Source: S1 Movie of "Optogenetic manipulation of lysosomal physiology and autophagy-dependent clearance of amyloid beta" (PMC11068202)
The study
The authors add lysosome-targeting signals to light-sensitive ion channels and pumps, so that light can be used to manipulate lysosomes in cultured cells and in living C. elegans. One tool, lyso-ChR2, is the blue-light-gated channel ChR2 directed to lysosomes.

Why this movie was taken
It accompanies a paralysis assay in strain CL4176, a model in which shifting worms from 16 to 25°C induces human amyloid-beta in muscle; this strain is known to become paralysed. lyso-ChR2 is expressed in muscle (myo-3 promoter). ChR2 needs the cofactor all-trans retinal (ATR), which worms cannot make. Four labelled panels: top left, CL4176; top right, CL4176 + light; bottom left, CL4176 + lyso-ChR2 + light; bottom right, CL4176 + lyso-ChR2 + ATR + light. Light means 470 nm pulses in long on/off periods. Images are greyscale, with no fluorescent marker described. Filmed at 46 h of amyloid-beta induction; labelled 4X speed. No clock or scale bar is seen in the frames supplied.

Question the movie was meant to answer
How does body movement compare among the four groups?

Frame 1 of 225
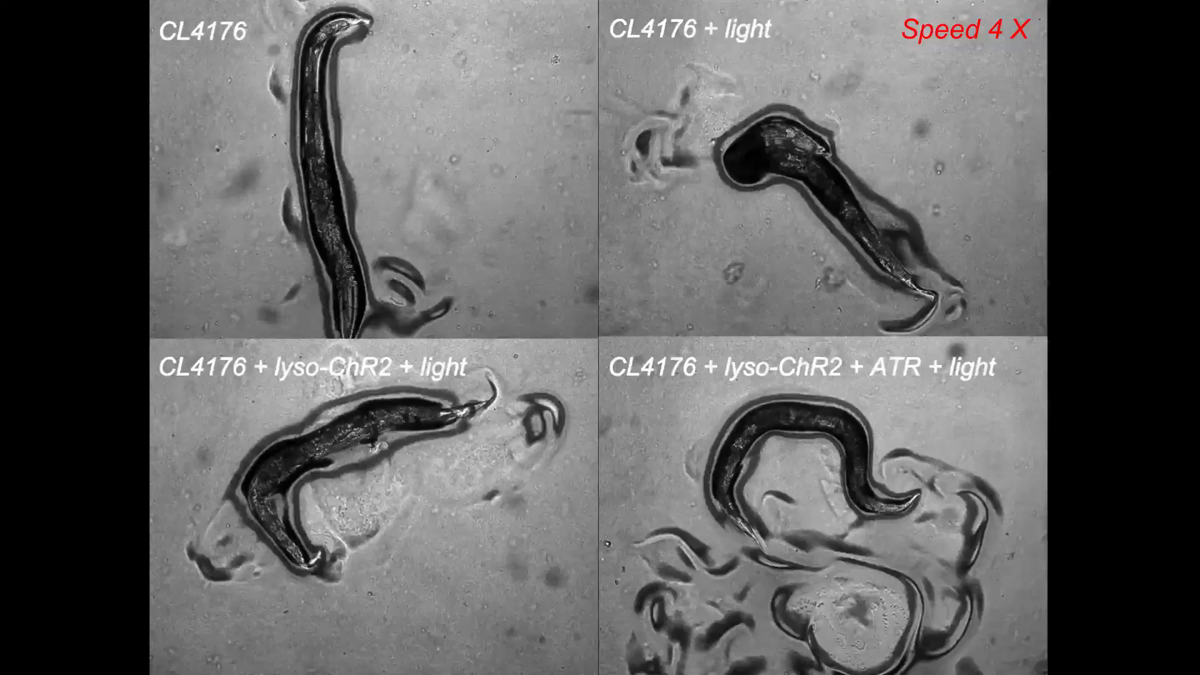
Each panel holds one C. elegans, whose body-wall muscles bend it by shortening on one side while the opposite side relaxes, under the control of excitatory and inhibitory motor neurons. Working against the pressurised body and elastic cuticle, these alternating contractions normally send waves along the worm that push it over the surface. In CL4176, warming induces amyloid-beta inside those same muscle cells, and by 46 h it would be expected to impair contraction. The experiment asks whether opening a cation channel in muscle lysosomes alters that decline, perhaps by changing lysosomal ion balance and protein clearance. Only the lyso-ChR2 + ATR + light worm should have a fully working channel; the others control for light and for the channel protein without added cofactor.

The ATR-fed worm holds a smooth, deep S-bend, as opposing muscles would produce in a crawling wave, and looping grooves beside it suggest earlier travel, by this worm or another. The untreated worm is nearly straight apart from one bent end, the light-only worm is sharply folded, and the worm without ATR is kinked, with marks mostly close to the body. These postures hint at poorer coordination in the controls, but a single frame cannot show paralysis.

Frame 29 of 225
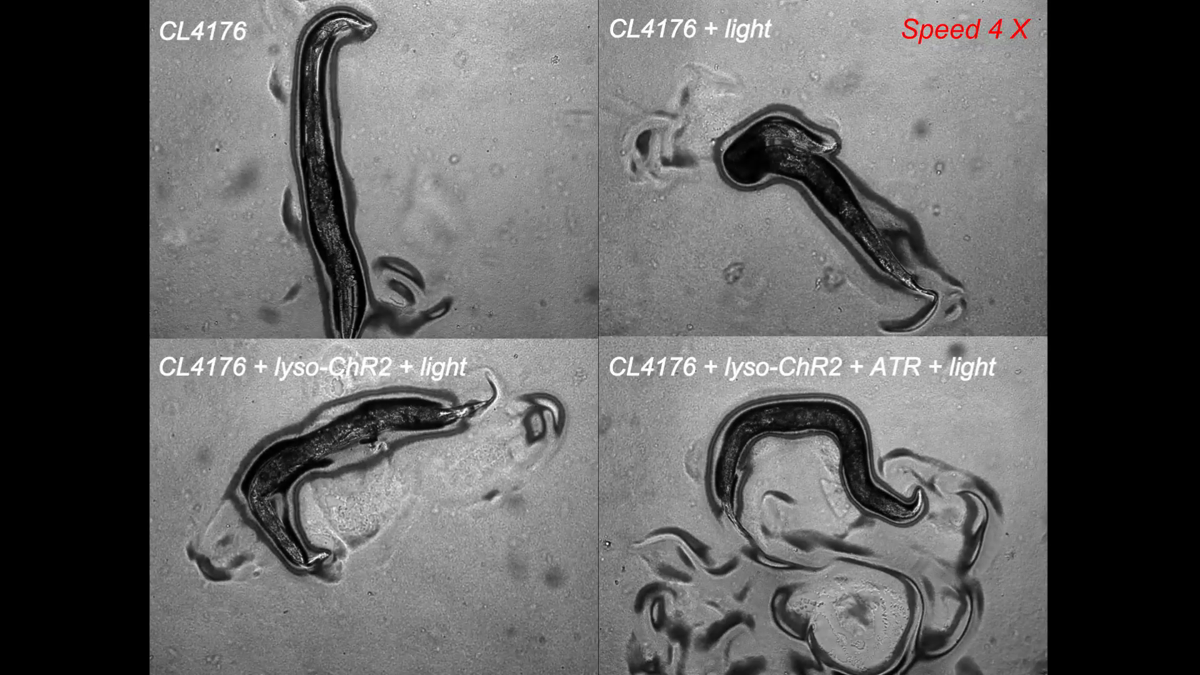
The ATR-fed worm's body-wall muscles are still generating a travelling bend that produces slow propulsion. Its leading end, probably the head, curls more tightly and pushes outward, the mid-body arch shifts the same way, and the thin trailing end draws up along its groove. Because the bends shift along the trunk while the animal slides, opposing muscles are probably contracting and relaxing in sequence well behind the head.

In the three controls, the trunk holds its bend or fold and the animal does not advance. Only one end moves: the tip shifts slightly in the untreated worm, the tip beside the fold extends in the light-only worm, and the bent end flexes in the worm without ATR. These worms are therefore alive. In other CL4176 assays, head movement often outlasts trunk paralysis, which fits this pattern. The difference supports a benefit that needs ATR, but with one animal per group and no view of lysosomes or amyloid, the mechanism remains a guess.

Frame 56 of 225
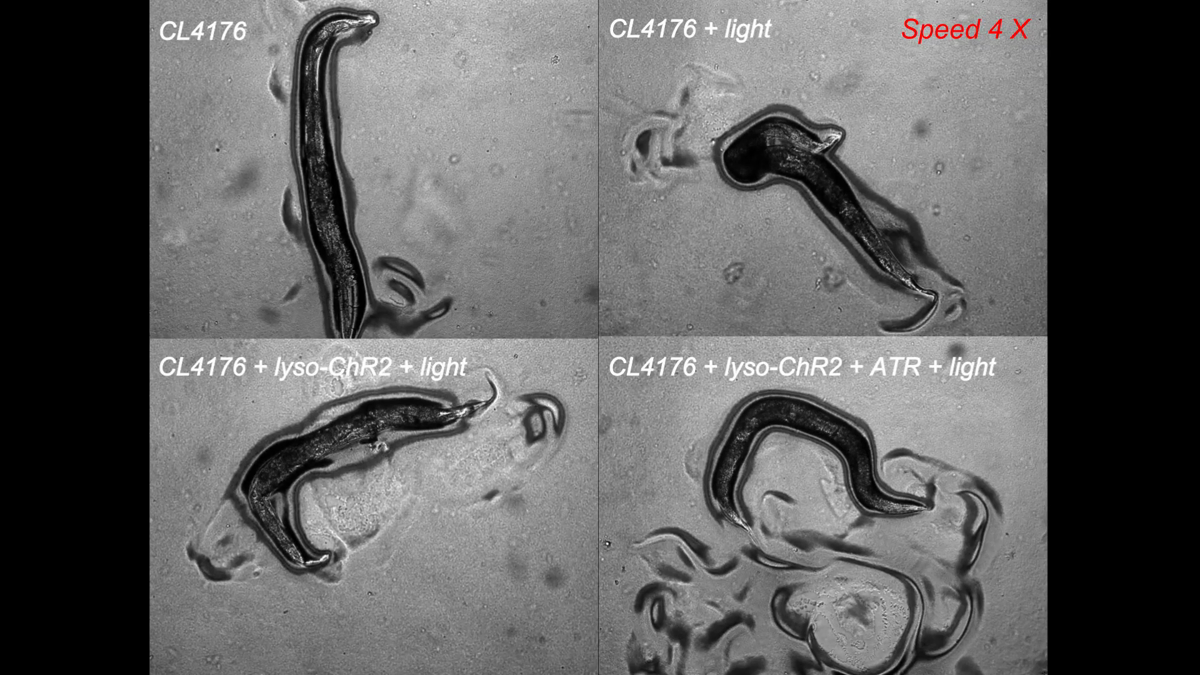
The ATR-fed worm stops advancing and slides backward along its own path, losing about two-thirds of the ground it had just gained, or roughly 0.4 of a body width. Its probable head uncurls first and then extends, and the slide follows as the neighbouring shoulder of the mid-body arch slopes down and thicker trunk refills the limb leading to the tail. Muscle on the inside of the head curl has presumably relaxed while the opposite side shortened. Because the whole trunk slides while its bends change shape, bending control still reaches well behind the head. The frames do not show whether this is an active reversal, which uses different ventral-cord motor neurons from forward crawling, or a passive slip after the head let go. By the end of the interval the slide has stopped.

The control worms keep their trunk shapes while only their mobile ends flex: the tip lifts in the untreated and light-only worms and shifts slightly in the worm without ATR. In C. elegans, nerve-ring motor neurons drive the foremost head muscles, whereas the trunk relies on ventral-cord motor neurons. Still trunks therefore fit regional weakness, though these views cannot separate failing muscle from reduced neural drive.

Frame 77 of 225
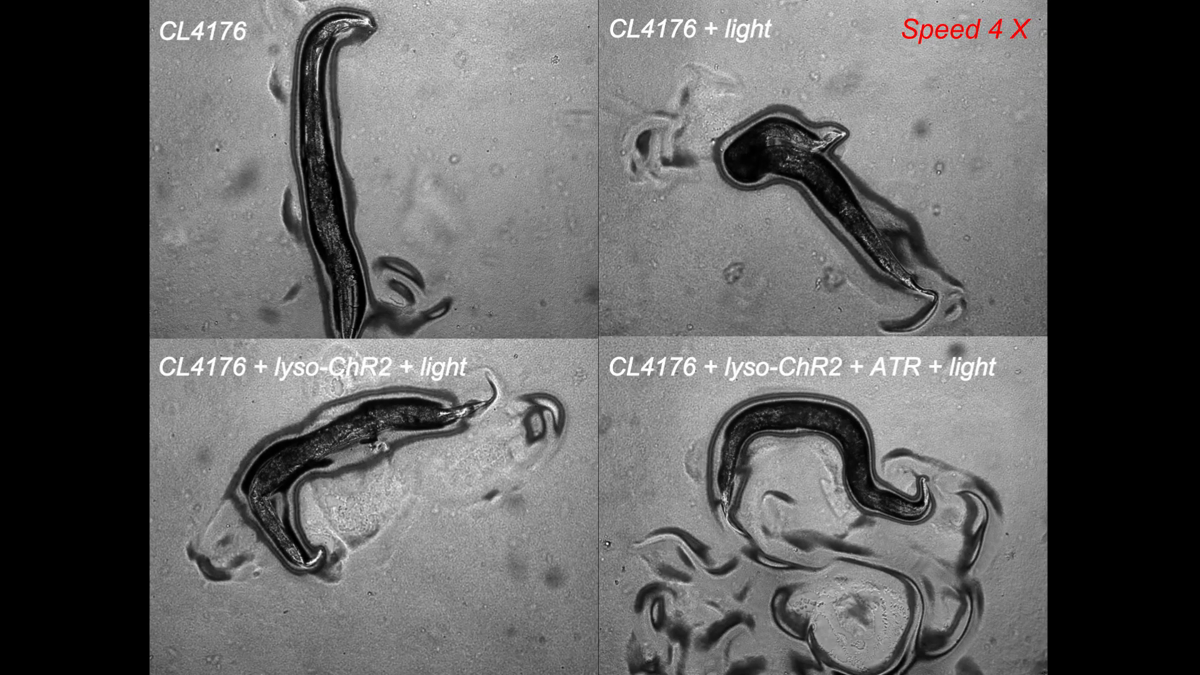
The ATR-fed worm has returned to forward crawling, with its trunk muscles bending in step with the head. Its probable head, extended at the start, curls progressively into a hook toward the side it curled to before. Meanwhile the shoulder of the mid-body arch moves outward and steepens, and the limb leading to the tail narrows as thicker trunk slides forward out of it. The body advances by about two-thirds of its width, more than recovering the ground lost in the backward slide and at the quickest pace so far.

Opposing muscles evidently still take turns. In other worms, ChR2 in the muscle plasma membrane makes light contract both sides together and shorten the body by about 15% (PMC5794093). No such shortening appears here, and the trunk keeps the same thickness through the backslide and recovery, but the frames do not show when light was on, so they cannot test for misplaced channel.

The control trunks remain fixed. The untreated tip bends back down gradually, undoing its earlier lift, while the light-only and no-ATR tips move slightly; none of this produces travel.

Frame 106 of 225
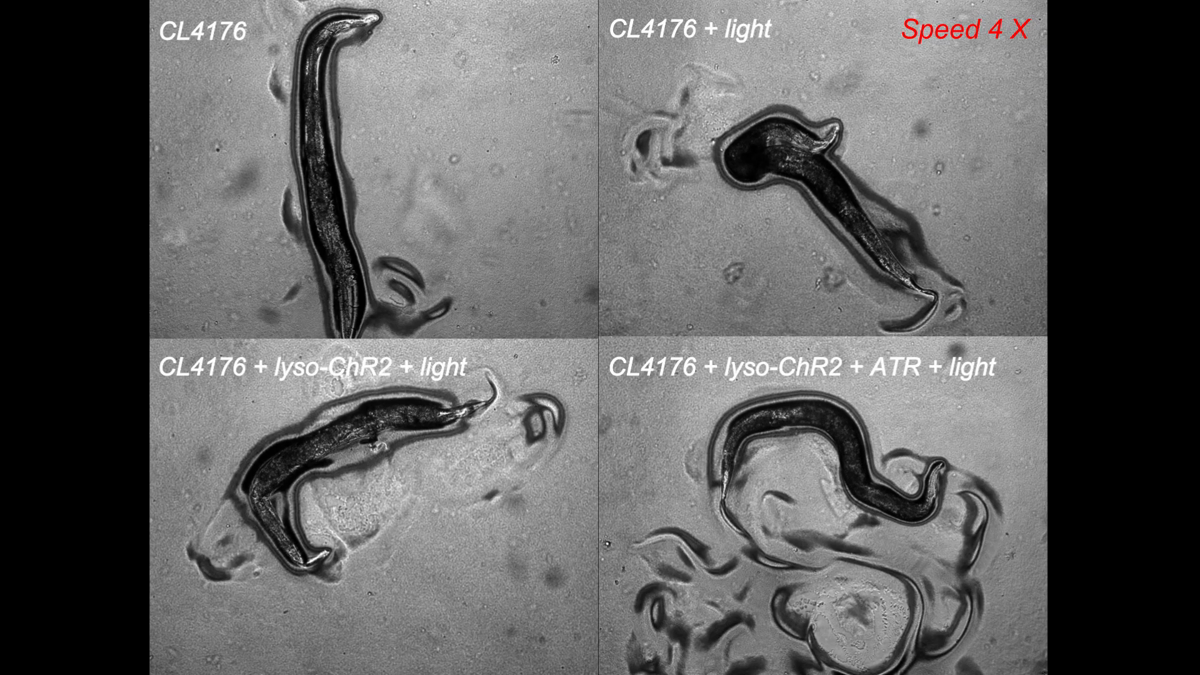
The ATR-fed worm keeps crawling forward, with trunk muscles extending the bend begun at its probable head. The head makes small, repeated flicks at its tip, while the broader bend behind it deepens and pushes outward. The tail limb thins further as thicker trunk is drawn over the arch, while the arch's outer path barely moves. The body is therefore sliding through its own curve, as expected when each segment repeats the bend of the one ahead. The quick tip movements and slower trunk bend suggest that fine head control and the locomotor wave are both still working. Progress is only about half a body width, so this is retained movement, not evidence of normal speed.

The controls still flex only their mobile ends: the untreated and no-ATR tips extend a little, and the light-only tip bends back. Their trunks neither bend nor slide, so head-type movements are not being converted into propulsion. With the no-ATR worm still among them, the contrast continues to fit a need for functional channel.

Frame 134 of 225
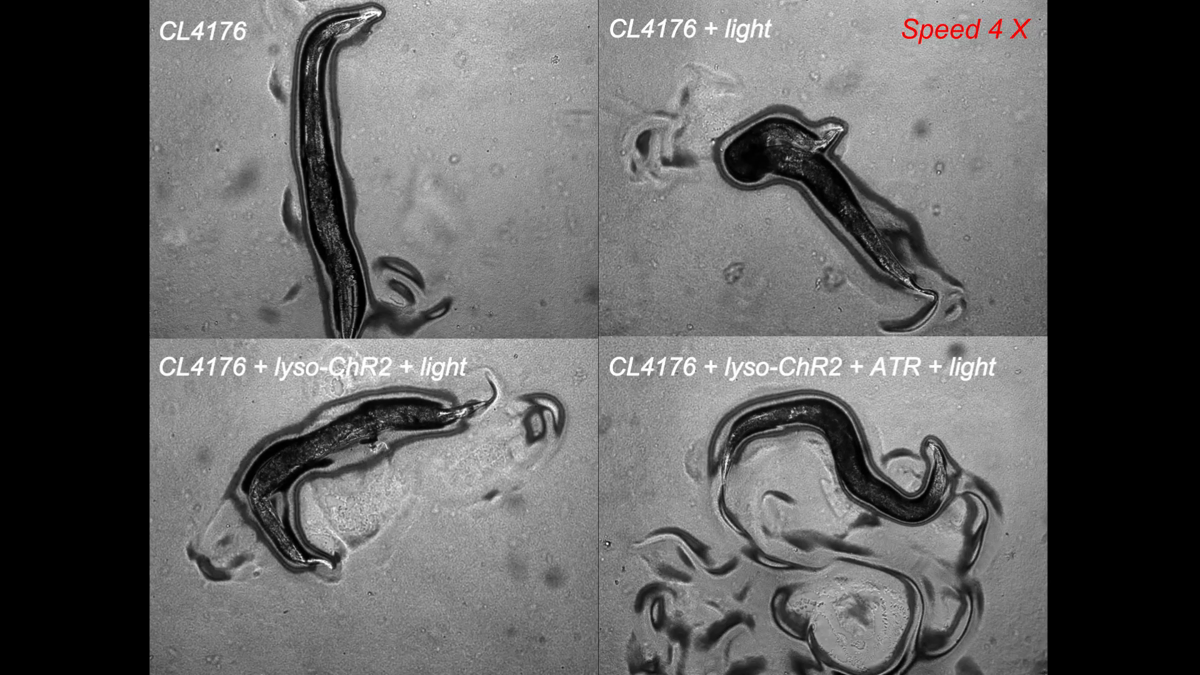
The ATR-fed worm's muscles reverse the bend at its probable head while the body keeps sliding slowly forward behind it. The tip, first crooked outward, straightens, then progressively hooks toward the inside of the curve, so muscle on that side has presumably taken over shortening as the opposite side relaxed. The base of the head bulges forward, and the corner where the mid-body arch enters this bend becomes rounder. Bending control therefore still extends into the anterior trunk. The rear arch holds its course, but the trunk there moves along it by about half a body width and the tapered tail is drawn up its limb. Movement is thus still propulsive while the head steers, and an arch that stays in place is what a body following its own track should leave.

The controls also move their mobile tips: the untreated tip unbends and lifts, opening the neck bend just behind it, the light-only tip extends, and the no-ATR tip lowers and bends the opposite way. Head-type movement thus persists in all four animals. Their trunks stay fixed, so the useful contrast remains trunk bending and sliding, which probably reflects better-preserved body-wall muscle with ATR.

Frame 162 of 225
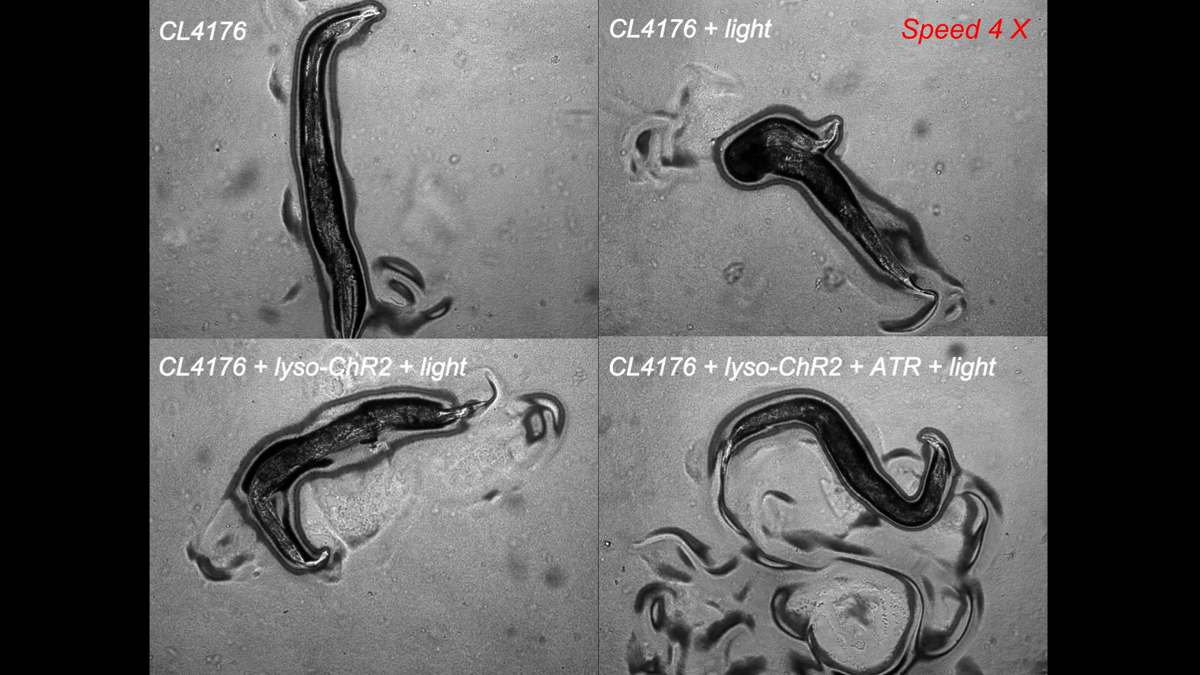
The ATR-fed worm's trunk muscles are redistributing bending along the body as it goes on sliding forward, more slowly than before. The bend behind its probable head tightens from a broad curve into a near V, while the shoulder of the mid-body arch relaxes and the trunk between them straightens into a slope. Muscle on the inside of the anterior bend is presumably shortening further while contraction at the shoulder eases. The change builds gradually, and the head tip keeps hooking toward the inside of the curve. Behind it, the trunk moves along the rear arch by about a third of a body width, and the thick body gives way to tapered tail higher up the limb. The shoulder also sloped down during the earlier backward slide, but here the body moves headward, so the same change of shape can accompany travel in either direction.

Among the controls, the no-ATR tip curls up and the light-only tip lifts, while the untreated worm is essentially still. None bends its trunk. The separation is therefore in both trunk bending and travel, although that travel is slow.

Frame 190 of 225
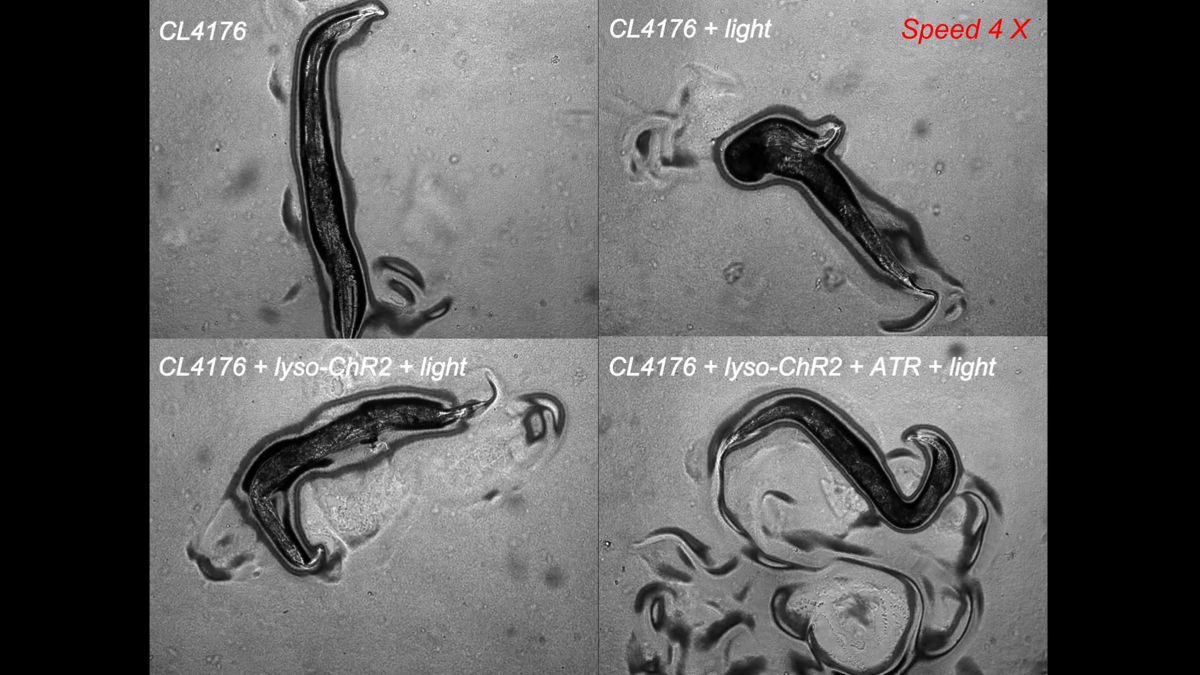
The ATR-fed worm's body-wall muscles pass the bend toward the tail and slide the animal slowly forward, again by about a third of a body width. Its probable head curls gradually into a deeper inward hook while the segment behind it bows outward, so muscle on the inside of the hook is presumably shortening as the opposite side relaxes. The sharp V behind it stays nearly in place, but the shoulder of the mid-body arch keeps flattening and its crest shifts tailward. At the rear, the thick trunk gives way to tapered tail farther along the arch, as expected if the body is being drawn forward. The steady pace since the bend began to tighten fits one slow forward wave still passing backward along the trunk.

The controls make only slight tip movements: the untreated tip extends, the light-only tip lowers a little and the no-ATR tip curls slightly. Their trunks remain fixed, so only the ATR-fed worm shows a trunk wave that produces travel, though well under a body length.

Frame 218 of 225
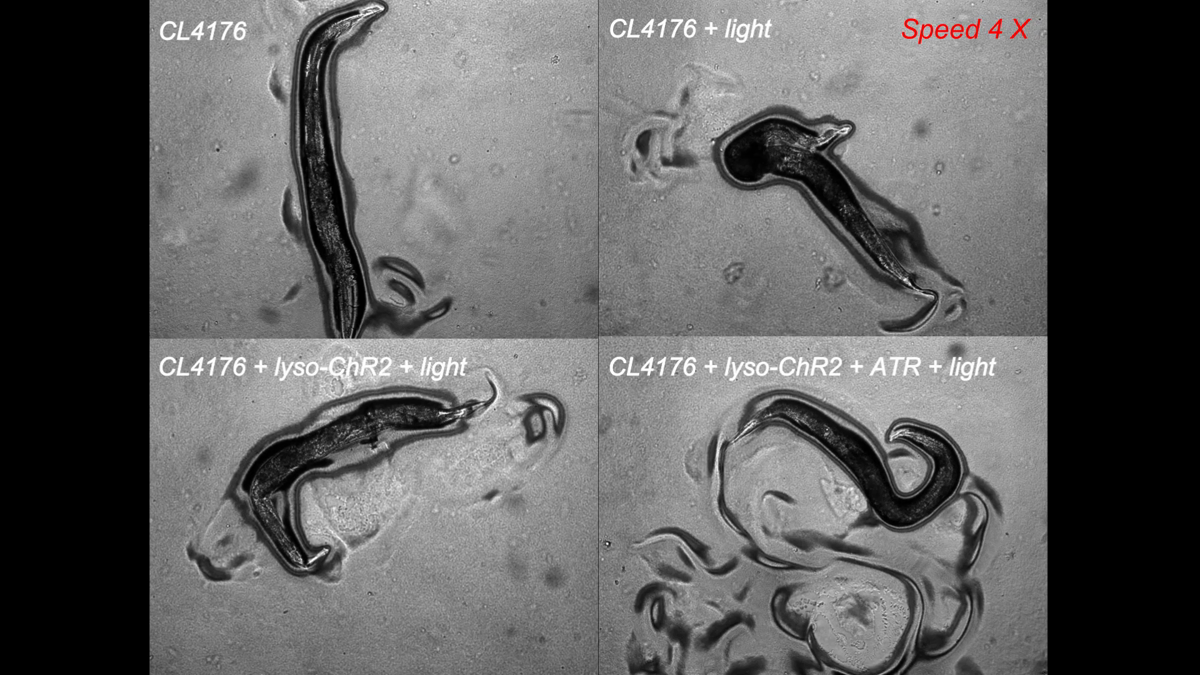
The ATR-fed worm's body-wall muscles are driving the forward wave along the whole animal, and the pace picks up: the body slides just over half its width, nearly twice the previous interval. Its probable head first sweeps outward and straightens, then bends back inward at the tip, while the V behind it opens into a rounded U. Muscles on opposite sides of the head have therefore presumably taken turns as the deeper bend broadened behind them. The tapered tail is drawn up over the rear arch, which flattens and pulls inward from its old outline. The tail thus seems to cut the corner instead of retracing its groove exactly, suggesting some sideways slip. The thin line left below it stays in place, as an empty groove would.

The light-only tip extends and the no-ATR tip straightens slightly, the untreated worm barely moves, and no control trunk bends. Near the movie's end, only the ATR-fed worm has crawled, slowly. This fits preserved muscle function needing active lyso-ChR2, but with no ATR-only worm shown, ATR itself is not excluded.

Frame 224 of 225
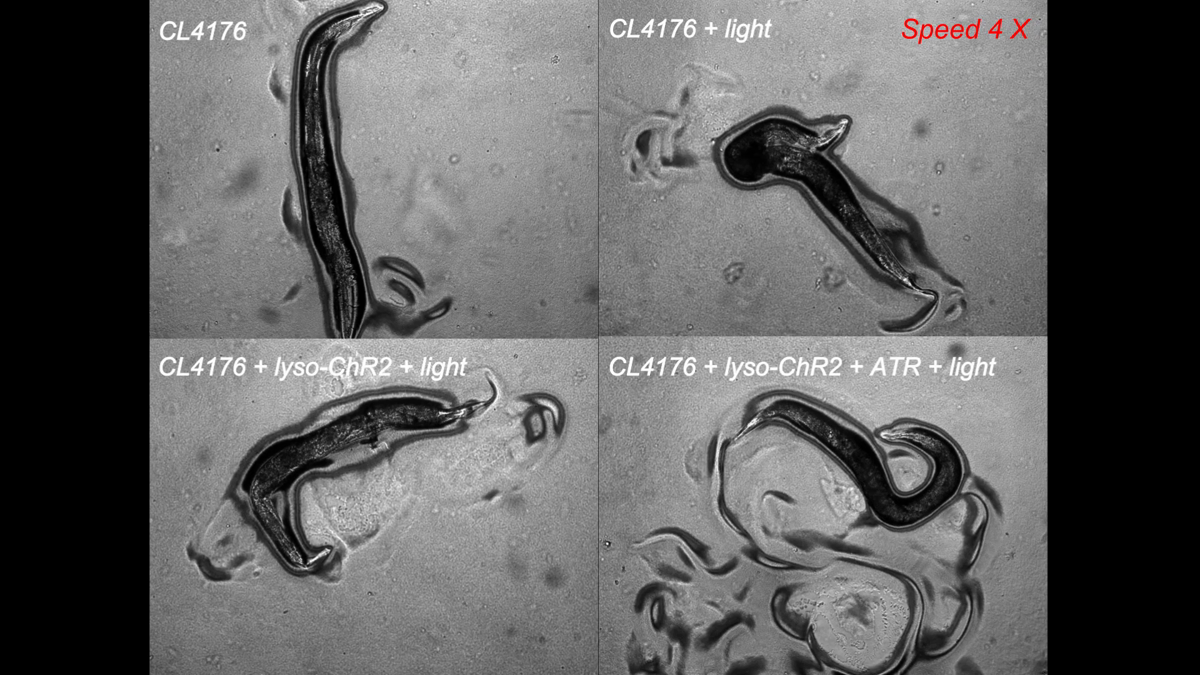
The ATR-fed worm makes one quick steering movement while its trunk goes on creeping forward. Its probable head holds the inward hook at first, then the tip abruptly unbends to point back toward the trunk and stays there. Muscle on the inside of the hook has presumably relaxed as the opposite side shortened. The rounded bend behind the head and the trunk slope barely change shape, but the body still slides along them by about a tenth of its width, much the same pace as just before. The change looks small mainly because the interval is short. The speed and small extent of the flick suggest local control of the foremost head muscles, as in the earlier tip movements.

The light-only tip bends slightly, while the untreated and no-ATR worms are essentially still. Across the movie, all four animals move an end, but only the ATR-fed worm bends its trunk and crawls, slowly and with one backward slide. That fits preserved body-wall muscle function with active lyso-ChR2. Whether lysosomes cleared amyloid-beta, or eased its damage in another way, cannot be seen here.

